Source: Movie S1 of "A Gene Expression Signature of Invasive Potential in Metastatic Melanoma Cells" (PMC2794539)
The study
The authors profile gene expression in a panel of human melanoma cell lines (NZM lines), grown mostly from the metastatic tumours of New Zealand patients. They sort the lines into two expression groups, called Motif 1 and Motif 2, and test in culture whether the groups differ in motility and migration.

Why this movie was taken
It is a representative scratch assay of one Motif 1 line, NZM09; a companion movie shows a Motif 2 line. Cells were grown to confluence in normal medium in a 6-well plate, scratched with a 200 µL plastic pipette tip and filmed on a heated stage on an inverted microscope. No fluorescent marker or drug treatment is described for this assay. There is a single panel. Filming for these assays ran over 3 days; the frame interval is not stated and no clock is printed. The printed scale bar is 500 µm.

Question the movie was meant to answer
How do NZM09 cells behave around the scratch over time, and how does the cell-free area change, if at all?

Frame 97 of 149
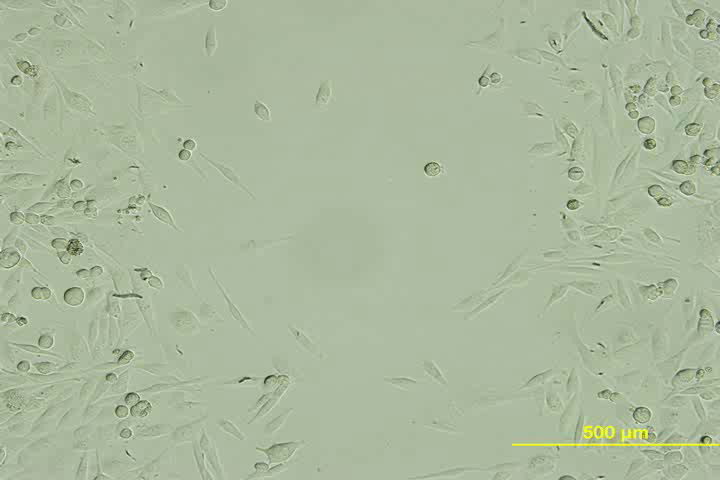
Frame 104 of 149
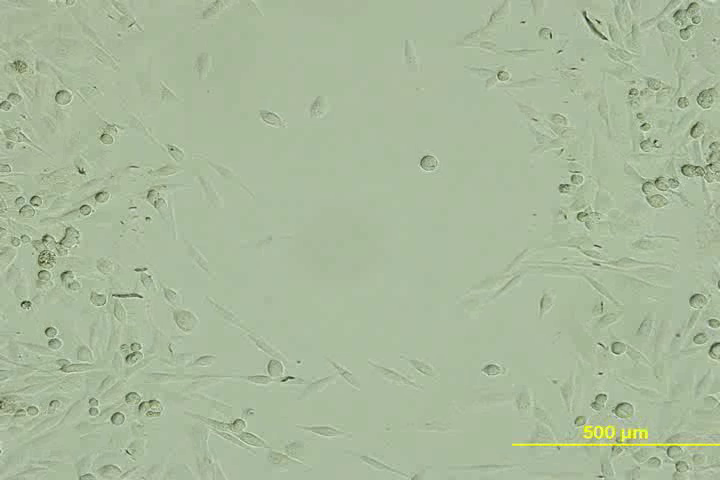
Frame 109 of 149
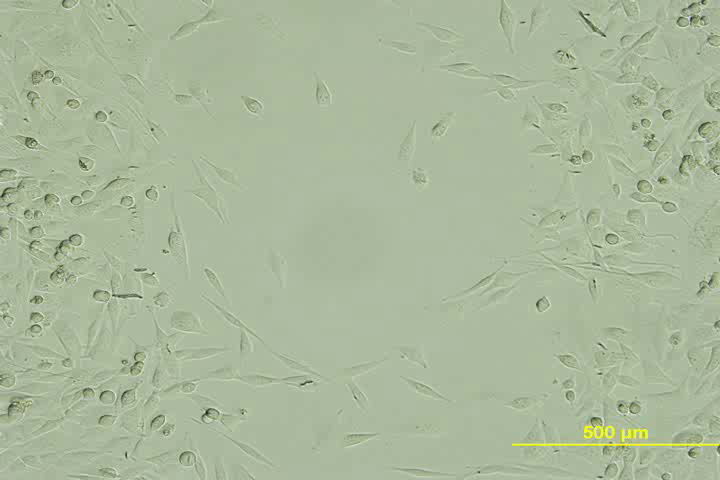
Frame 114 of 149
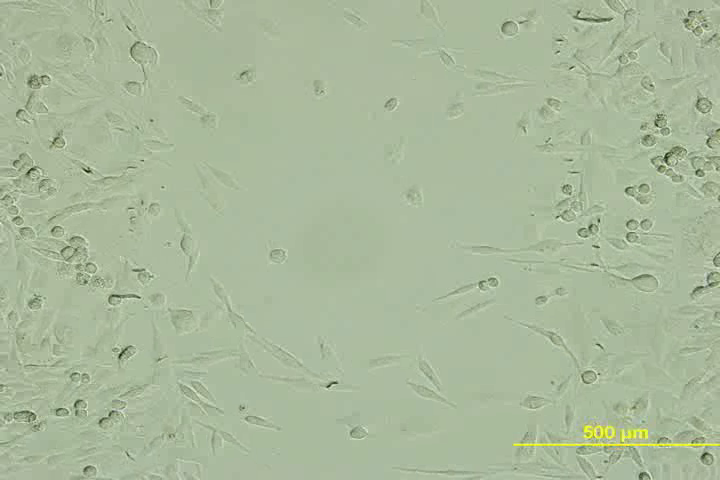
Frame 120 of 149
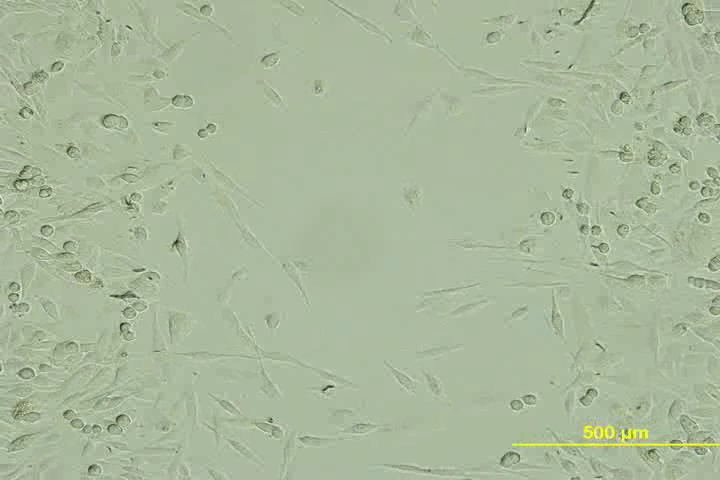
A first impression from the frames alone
A daughter of the delayed mitosis seems to stop moving and stop dividing. The lone gap cell stays round from about frame 94, is a doublet at frame 106 and separates by frame 109. One probable daughter then stays as a small, ragged, poorly spread body at almost the same place from about frame 114 to 138, while neighbouring gap cells crawl past and divide. The notes record the delay but not the daughter's later fate. In other human cells, an overlong mitosis can be remembered and make daughters arrest through 53BP1, USP28 and p53. Linking that pathway to this cell is inference, as is the daughter's identity across frames 109 to 114; chromosome damage or slow death would also fit.

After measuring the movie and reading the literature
Daughter cell rests long, then moves again
After a slow division, one melanoma daughter cell sat nearly still for about 30 frames but moved away at the end of the film, so in this single case the stop was not permanent; why it paused is untested.

The tests that the proposed explanation needs cannot be run: this film has no marker for the cell cycle, p53 or viability, and one lineage cannot link mitosis length to daughter behaviour. What the film can show is whether the daughter truly stopped.

The description is sound up to frame 141. The mother rounds at 94, divides at 106, and the lower daughter can be followed in every frame until it settles at 112 as a small ragged body. Over 30 frames it shifts 7-10 px in all 12 tracker settings. It is in the same place on the refreshed frames 121 and 133, so compression did not freeze it.

The first reader's window closed at 138. At 142-143 the body stretches; at 144-145 it leaves its site and rounds. It has moved 22-27 px by frame 146 in 12 of 12 settings, and by eye about 50 px by 149. A shrunken body nearby stays put to the end. So in 1 of 1 case the stop was a pause. Against an entirely healthy reading, the cell looks ragged afterwards, and a neighbour touches it as it departs; slow decline or a pull remains possible. Automatic tracking fails in the last frames.

The sister probably rested from 111 to about 122 and then moved off, but another cell overlaps it at 121-125, and only 2 of 3 tracker windows follow the departure.

The delayed mitosis is weaker than stated. For half of its 12 round frames the mother still moves and extends protrusions. Settled rounding lasts about 6 frames, against 1-3 in five other gap cells. One of those five also spent about four frames rounded with protrusions. Daughters of short mitoses varied: some elongated quickly, others stayed round or near their birthplace for several frames.

"Stopped dividing" cannot be judged, because only 43 frames follow birth and the line doubles in roughly a day.

Arrest through 53BP1, USP28 and p53 after long mitosis is established in other cells, but it concerns the cell cycle; here the evidence offered was stillness, and the stillness ended. The nearest opened work describes temporary, sister-unequal quiescence in cancer cells by reporter. What is left is an anecdote about motility. The source paper's scratch, proliferation and knockdown data contain nothing on single daughters in the parts examined, and Movie S2 offers no usable comparison. Verdict: a reversible pause in one daughter, cause untested, low interest.

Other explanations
1. Arrest through 53BP1-USP28-p53 after a long mitosis. FOR: settled rounding about 6 frames against 1-3 in 5 other gap cells. AGAINST: movement resumed; the published effect is on the cell cycle, not crawling; no marker or p53 status. About 0.05 as the cause of the stillness; cell-cycle arrest itself is untested, not excluded.
2. Chromosome damage or slow death. FOR: ragged, granular look, also at f145-149. AGAINST: spreads, elongates, travels. The film ends too soon to exclude it. About 0.1.
3. Passive release or pulling by the neighbour touching it from f143. FOR: timing. AGAINST: stretching starts at 142 and it goes left at 147-149, away from that neighbour (by eye). About 0.1; contact could also trigger active movement.
4. Mistaken identity. AGAINST: continuous in every frame to 144. About 0.03 for the studied daughter; higher, perhaps 0.2, for the sister after the overlap at f121-125.
5. Compression freezing. Excluded for position by frames 121 and 133.
Probabilities overlap because causes can combine.

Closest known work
Nearest opened: PMC8703172 (passages). Daughters of cancer cells enter temporary quiescence of variable length after mitosis, sometimes unequal between sisters. Same: a reversible, unequal rest after division. Differs: it reads a cell-cycle reporter, mainly PC3 and 3T3; this film shows motility only.
PMC4946878 (opened, passages): long mitosis triggers 53BP1/USP28/p53 arrest in RPE1 cells (about 100 against 30 min). Differs: cell-cycle arrest in many marked cells, called irreversible; here one daughter's stillness ended.
PMC11466822 (opened, passages): review; delays above a threshold cause p21 and G1 arrest in daughters.
PMC3120805 (title and abstract opening only): p53 function often abnormal in melanoma.
Left as new: only one NZM09 daughter's motility pause and its end, an anecdote.

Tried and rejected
Compression freezing (rejected by frames 121 and 133). Mistaken identity (rejected for this daughter; less firmly for the sister). Tracker settings varied: stasis and departure hold in 12 of 12, sister departure in 2 of 3. Mother outline diameter includes halo and shows no clear trend, so it was not used to date mitosis. My earlier count of 3 comparison mitoses was too selective; two further gap cells were added, one showing earlier unsettled rounding. Tracks of the f132 daughters merged and were discarded. The long spindle control moved 55 px with a patchy track. Searches for NZM09 p53 status and for motility pauses after division gave no direct match.

